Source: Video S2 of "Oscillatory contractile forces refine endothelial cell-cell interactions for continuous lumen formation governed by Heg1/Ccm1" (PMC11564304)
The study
The authors film living, anaesthetised zebrafish embryos while neighbouring vessel sprouts join to form the dorsal longitudinal anastomotic vessel (DLAV). They study how the actomyosin cytoskeleton and the genes heg1, krit1 and rasip1 affect contacts between endothelial cells and lumen formation. Where two cells meet, a luminal pocket can form, bordered by a ring of cell-cell junction.

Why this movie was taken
It is part of the basic description of the cytoskeleton at these contacts, before the mutants are examined. It belongs with the wild-type description; the caption gives no mutation or treatment. Green is Myl9a-GFP, reporting myosin; red is mRuby2-UCHD, reporting actin. Both are in endothelial cells; labelling can be mosaic, so cells may differ in colour. Single merged panel, confocal, imaged from 32 hours post-fertilization. The printed clock runs from 00:00 to 111:28, apparently min:s, or about 38 s per frame over 177 frames. No scale bar is visible. The black strip at the left of the last frame is probably from drift correction.

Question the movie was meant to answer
How are myosin and actin distributed along the junction between the cells, and does this distribution change over time?

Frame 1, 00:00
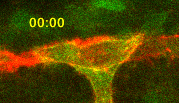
The tip of an intersegmental sprout has climbed between the somites and spread along the dorsal side of the trunk, where it meets sprouts from neighbouring segments to build the DLAV. Its stalk enters from the ventral side and widens into a T, with endothelial arms running in both directions along the body axis. When such cells meet, the first contact normally expands into a ring of adherens and tight junctions. The membrane inside the ring becomes apical, and a luminal pocket can open there. Actin filaments support the junction, and myosin II, reported here by its light chain Myl9a, can pull on them to tension or reshape it. The movie asks where along the ring each sits, and whether that changes.

At the start a contact already seems established. Actin and myosin together outline a lens-shaped area above the stalk, probably the junctional ring, with both strong at its tapered end and along its ventral border. Actin dominates much of the dorsal border. The adjoining cell on one side is rich in actin but shows little myosin, which may reflect mosaic labelling rather than true absence. One frame cannot show whether the enclosed area is an open lumen or apposed membranes, since neither marker labels junctions or lumen directly.

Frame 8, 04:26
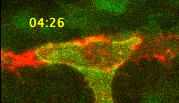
The border between the myosin-positive cell and its actin-rich neighbour is being remodelled without clearly lengthening or shortening the contact. At the end meeting this neighbour, a ragged, blurred tip gradually resolves, most clearly after about 03:10, into a smooth, rounded arc where myosin and actin run together. Myosin pulling on junctional actin could smooth an edge this way within minutes, though retreat of overlapping lamella or a slight focus shift could also sharpen it.

The dorsal border changes too: the actin-dominated stretch shortens to its middle portion, while the part nearer this rounded end becomes a thinner line with relatively more myosin. The distribution along the border is therefore uneven and changes within minutes. The neighbour also extends a thin ventral actin process, probably a filopodium, so its edge remains exploratory.

Because the arc coincides with the edge of myosin labelling, my "junctional ring" may partly be that cell's cortex. An open lumen is still not demonstrated.

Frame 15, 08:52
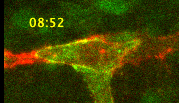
The dorsal border is shifting from an actin-rich edge toward a mixed actomyosin one, and it is becoming straighter. The thick, ragged actin band left at 04:26 thins, and from about 07:36 myosin runs with actin along much of it; by 08:52 they form a nearly straight line toward the actin-rich neighbour. Myosin pulling on bundled actin would probably straighten an edge like this, though tension was not measured and a small focus change could contribute. The straightening is local: over the stalk the ventral border stays bowed ventrally by about a quarter of the stalk's width, and the contact does not clearly shorten.

The neighbour withdraws its ventral filopodium and its arm slims, resolving into two actin-rich edges, as if settling from exploration into a compact connection. The rounded arc I described there was not a stable endpoint: it blurs by 05:04 and ends as a pointed tip. Myosin also concentrates where the ventral border meets the stalk. An actin spot persists within the enclosed area from 07:36; its nature is unclear, and no lumen is demonstrated.

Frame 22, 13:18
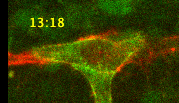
The endothelial cells are redistributing actomyosin locally, and the even, straight dorsal border at 08:52 proves temporary. By about 11:24 actin has regathered into a thick patch along its middle, lying just outside a thinner myosin-containing line, and by 13:18 it trails off as a ragged edge. This probably reflects renewed protrusion by one cell over the contact, so my earlier reading of a shift toward mixed actomyosin was premature.

At the actin-rich neighbour, the sharp pointed tip blurs from 09:30, and by 13:18 actin extends from the neighbour along the ventral border. The two cells may be overlapping more there, though a focus change could also blur the tip. Actin also builds at the angle between stalk and opposite arm from about 11:24, while myosin remains prominent on the stalk's other shoulder.

The enclosed actin spot fades, leaving a more distinct myosin-poor oval. It could be a pocket or a nucleus; neither marker settles this.

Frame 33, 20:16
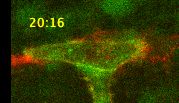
The actomyosin outline is lengthening along the body axis, mostly toward the actin-rich neighbour, where its tip advances gradually from 13:18. By 20:16 that tip is a compact actin-myosin focus, and the neighbour's actin along the ventral border has mostly retreated. The cells may be extending their contact there, although the myosin-positive cell may simply be sliding over its partner.

The opposite end also gains a cap of actin and myosin, most clearly from 19:00. Meanwhile the actin cable at the angle between stalk and that arm thins, and myosin forms a more continuous curved line across the stalk's top. Actomyosin is therefore moving between sites rather than accumulating evenly, and may be reinforcing the ends while tensioning the ventral border.

The dorsal border loses its dip and looks flatter by 20:16, while the myosin-poor oval becomes indistinct. Because this comes mainly after 19:00, a focus shift is possible, and it is not evidence of lumen collapse. The internal actin spot flares near 14:34, then fades.

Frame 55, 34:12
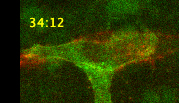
The ventral border over the stalk goes through a myosin pulse while the cells change shape at both ends. Myosin there thickens from a fine line into a broad band, brightening by about a fifth by 30:24 and then weakening. As it brightens, the border lifts from a ventral bow of about a quarter of the stalk's width to nearly straight around 29:08, and the bow begins to return as myosin falls by 34:12. Actin keeps a line there throughout. Myosin shortening this border would explain the timing, though force is not measured.

The myosin-positive arm toward the actin-rich neighbour slims as the opposite end pushes outward and becomes blunt. The compact focus at the slim tip is temporary: by 24:42 it opens into a thin point, then merges with the neighbour's increasingly diffuse actin, suggesting overlapping cell edges. Inside the blunt end, actin puncta become prominent, perhaps cortical actin on the membrane facing us.

Over the stalk, the dorsal border rises into an actomyosin-lined peak at 22:48–24:42, with a dip beside it. The myosin-poor oval reappears beneath, clearest around 29:46–31:40; both flatten by 34:12. A nucleus or pocket could do this, so a lumen remains unproven.

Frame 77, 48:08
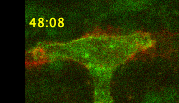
Myosin leaves the ventral border over the stalk, and that border relaxes into a bow. Its myosin falls by about a quarter by 43:04, while the border sags ventrally by up to a third of the stalk's width, most at about 36:06 and 46:52. Loss of contraction would explain this. A thin actin line still crosses the stalk's top and joins the rest of the outline. One T-shaped cell would need no edge there, so the outline is best read as a tip–stalk junctional ring; such rings carry Myl9a along the junction in wild-type embryos (PMC11550478). Without a junction marker this remains an inference.

At the actin-rich neighbour, the ring's arm is narrow until about 43:42, when actin and myosin gather in a compact cap. The arm then widens, and from about 46:14 to 48:08 the cap opens into a small loop carrying both proteins, possibly a young contact where cells overlap, although a membrane fold could look similar.

The blunt opposite end holds dense actin puncta until about 43:42; they fade by 45:36 as it narrows to an actomyosin-rich tip. The dorsal dip smooths into a dome by 41:10, with a ragged actin fringe outside it. The myosin-poor oval widens, then fills in after 43:42; it could be a nucleus.

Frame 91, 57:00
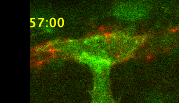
Myosin surges at the ventral border over the stalk, and the border straightens with it. By 57:00 myosin there is about 45% brighter than at 48:08, and the ventral bow of about 30% of the stalk's width is gone by 56:22. A clear actin line runs along the same border, narrower than the myosin band. This coupling suggests contraction of the junction. The opposite end also draws back, its reach from the stalk shortening by about 15%, and sharpens from a blunt cap to an actomyosin tip.

Myosin also appears strong along the dorsal slope at 51:56–52:34, then breaks into patches by 57:00. The onset is unreliable: the image changes in a single step at 51:56, when signal outside the vessel also jumps, probably from a focus shift. The stalk surge continues for minutes after that step, so it cannot be explained by the step alone.

At the neighbour, the small loop seen at 48:08 compacts by 51:18 and then merges into nearby actin. Just ventral to it, actin bounds an elongated, myosin-poor area from 51:56 to 57:00. It may have entered focus with the step, and could be a contact or the neighbour's own edges.

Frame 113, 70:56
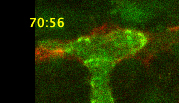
Myosin weakens at the border over the stalk and gathers at the rounded end away from the actin-rich neighbour. Stalk-border myosin falls by about a quarter from 57:00. The far end is pointed and weakly labelled until about 61:26, broadens by 63:58, and by 70:56 its curved cortex is roughly half again as rich in myosin. Actin lines the same curve and strengthens modestly once bleaching is allowed for, so this is an actomyosin edge, perhaps contracting locally or reinforcing a contact. A second myosin patch forms on the dorsal shoulder from 66:30, beside the actin fringe, where the two proteins remain partly segregated.

Over the stalk, the border sags slightly around 62:04, then straightens again by 66:30 as myosin briefly recovers. It remains as an arc carrying both proteins, in keeping with the ring's border against a stalk cell.

Toward the neighbour, the arm narrows to a neck. The actin lines seen at 57:00 close into a rounded outline with a dark centre by 59:32–61:26, then fill in by about 66:30, so it was not a lasting ring. By 70:56 an actin-rich tip joins the neck, with a faint mixed strip above suggesting overlap. No lumen is demonstrated.

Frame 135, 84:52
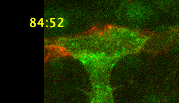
The myosin gathered at the ring's rounded end disperses again, so it was a transient pulse rather than lasting polarity. It stays high until about 74:06, condenses into compact foci by 75:22, with actin in the focus at the tip, and has largely dispersed by about 81:42, leaving a tapered end with a thin actomyosin edge. Coalescing cortex could contribute, but brief Myl9a hotspots that quickly disperse are known on wild-type endothelial junctions (PMC11550478).

The border over the stalk repeats its earlier behaviour. It sags to about a quarter of the stalk's width by 79:10–81:04, when myosin is weak, then straightens by 84:14 as myosin gathers at the shoulder facing the actin-rich neighbour and spreads across the stalk's top. A thin actin line remains beneath the broader myosin band.

The neck opens by 73:28 into a broader arm lying dorsal to the neighbour. The neighbour's actin advances slightly toward the stalk beneath it, rounds up by 82:20, then resolves into an oblique band along their border. This strengthens the case for an elongating overlap, with actin dominating the band. Dorsal actin stays segregated as a fringe, and no lumen is demonstrated.

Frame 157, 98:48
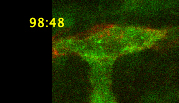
The myosin-positive outline is extending along the body axis on the side away from the actin-rich neighbour. Its end there advances relative to the stalk, most clearly after 91:50, and its reach grows by about 40% over or beside the faint actin-positive process. Actin and myosin line the advancing tip, and by 98:48 myosin has gathered along its ventral border. This could be a lengthening overlap, with myosin bracing the edge behind a protruding front, though contact formation there is unproven.

Over the stalk, the broad myosin band narrows to a thin arc by 94:22, and a sharp actin line coincides with it, clearest around 91:12. The border stays fairly straight while the two run together; by 98:48 myosin has weakened more than actin.

On the other side, the neighbour's oblique actin band swells by 87:24, condenses to a focus by 89:18–91:50 and shrinks to a spot with a faint ventral strand, while the myosin-positive arm fills the space. The overlap band I described at 84:52 was therefore temporary; retraction or local actin disassembly could explain its loss, although drift crops the neighbour.

Dorsal actin separates from the myosin-containing border by 96:16, perhaps marking another cell's overlapping edge. No lumen is demonstrated.

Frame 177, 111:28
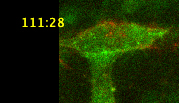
The border over the stalk loses its myosin, bows, and then regains myosin and straightens. Myosin there drops to its lowest level by about 103:52. Actin still marks the line at 101:20, and by 101:58 the line sags ventrally by more than a third of the stalk's width, before fading itself. Myosin returns from 106:24, and by 111:28 a continuous myosin-rich line, with a fainter actin line, runs nearly straight across the stalk onto the ventral border. This supports cyclic contraction of the ring's ventral border.

Toward the actin-rich neighbour, a dorsal actin strand clear at 103:14–105:08 is lost by 109:34. The dorsal slope straightens, the arm tapers to a thin neck, and a fine ventral actin process, probably a filopodium, appears. Drift cropping hides where the strand went.

The opposite arm extends a little further until about 107:40, then draws back slightly and narrows to a myosin-containing point by 111:28, while ventral actin lines a step behind it, perhaps a second cell's edge.

Across the movie, actin stays along most of the outline and myosin comes and goes in pulses. The outline itself persists and is probably a junctional ring; no lumen is demonstrated.

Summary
Endothelial sprouts build the DLAV by joining, then reshaping their contacts with actin-driven protrusion and myosin-driven contraction. An actomyosin-lined, lens-shaped outline sits above the stalk from 00:00 and persists throughout while its border is remodelled. Its axial length grows by about a fifth by 34:12, and the end away from the actin-rich neighbour draws back by 57:00, then extends strongly between about 85 and 107 minutes. Dorsal actin changes from a thick band to a straighter mixed edge (08:52), then regathers as a fringe (13:18). A small actomyosin loop at the neighbour (48:08) does not last. Over the stalk, myosin rises and falls repeatedly, and the border straightens and bows with it.

The outline is most probably a junctional ring between tip and stalk cells. An actin line crosses the stalk's top, where one T-shaped cell would need no edge; ZO1 and VE-cadherin reporters show rings at this site in other wild-type embryos of this study; and Myl9a lies along such rings (PMC11550478). No junction marker is present here, and no lumen was demonstrated.

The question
If the outline is the ring, actin lines most of it most of the time, including over the stalk, and is strongest dorsally and at the neighbour. Myosin overlaps with it but concentrates in pulses: over the stalk around 30 and 57 minutes, at the far end around 66–78 minutes, and over the stalk again around 84–87 and 111 minutes. The distribution is therefore uneven and changes within minutes. Where myosin rises over the stalk the border is straight; where it falls the border bows ventrally. This fits local contraction of the junction, although force was not measured. Actin signal fades to roughly a third by bleaching, which makes late actin look weaker than it is. A one-frame change in focus at 51:56, mosaic labelling and drift cropping also limit comparisons.

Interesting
1. Over the stalk, myosin and border shape move together. The border is nearly straight at about 30, 56, 66, 84 and 111 minutes and bowed at about 36, 47, 79–81 and 102 minutes (rank correlation of myosin with bow −0.74, strongest without delay, and the same when the border is located from actin alone). The link is clear in this one border; cause is not shown. A ZO1 or VE-cadherin reporter would confirm the junction, laser cutting would test tension, and acute myosin inhibition should leave it bowed.

2. Myosin, with some actin, brightens at one end from about 66 minutes, condenses into foci (75:22) and disperses by about 82; that end later extends. Contraction pulses may alternate with protrusion. I am fairly confident of the pulse, but one sequence cannot establish a link. Faster volumetric imaging could correlate myosin with edge speed.

3. Dorsal actin often lies outside the myosin-containing line (13:18, 48:08, 70:56). It may be a protrusion by this cell or an overlapping neighbour; junction-based lamellipodia rich in actin, lasting about 6 minutes, are known in the DLAV (PMC6119192). Separation is fairly clear; ownership is unknown. Differently labelled neighbouring cells would identify its owner, and local Rac inhibition would test whether it drives contact growth.

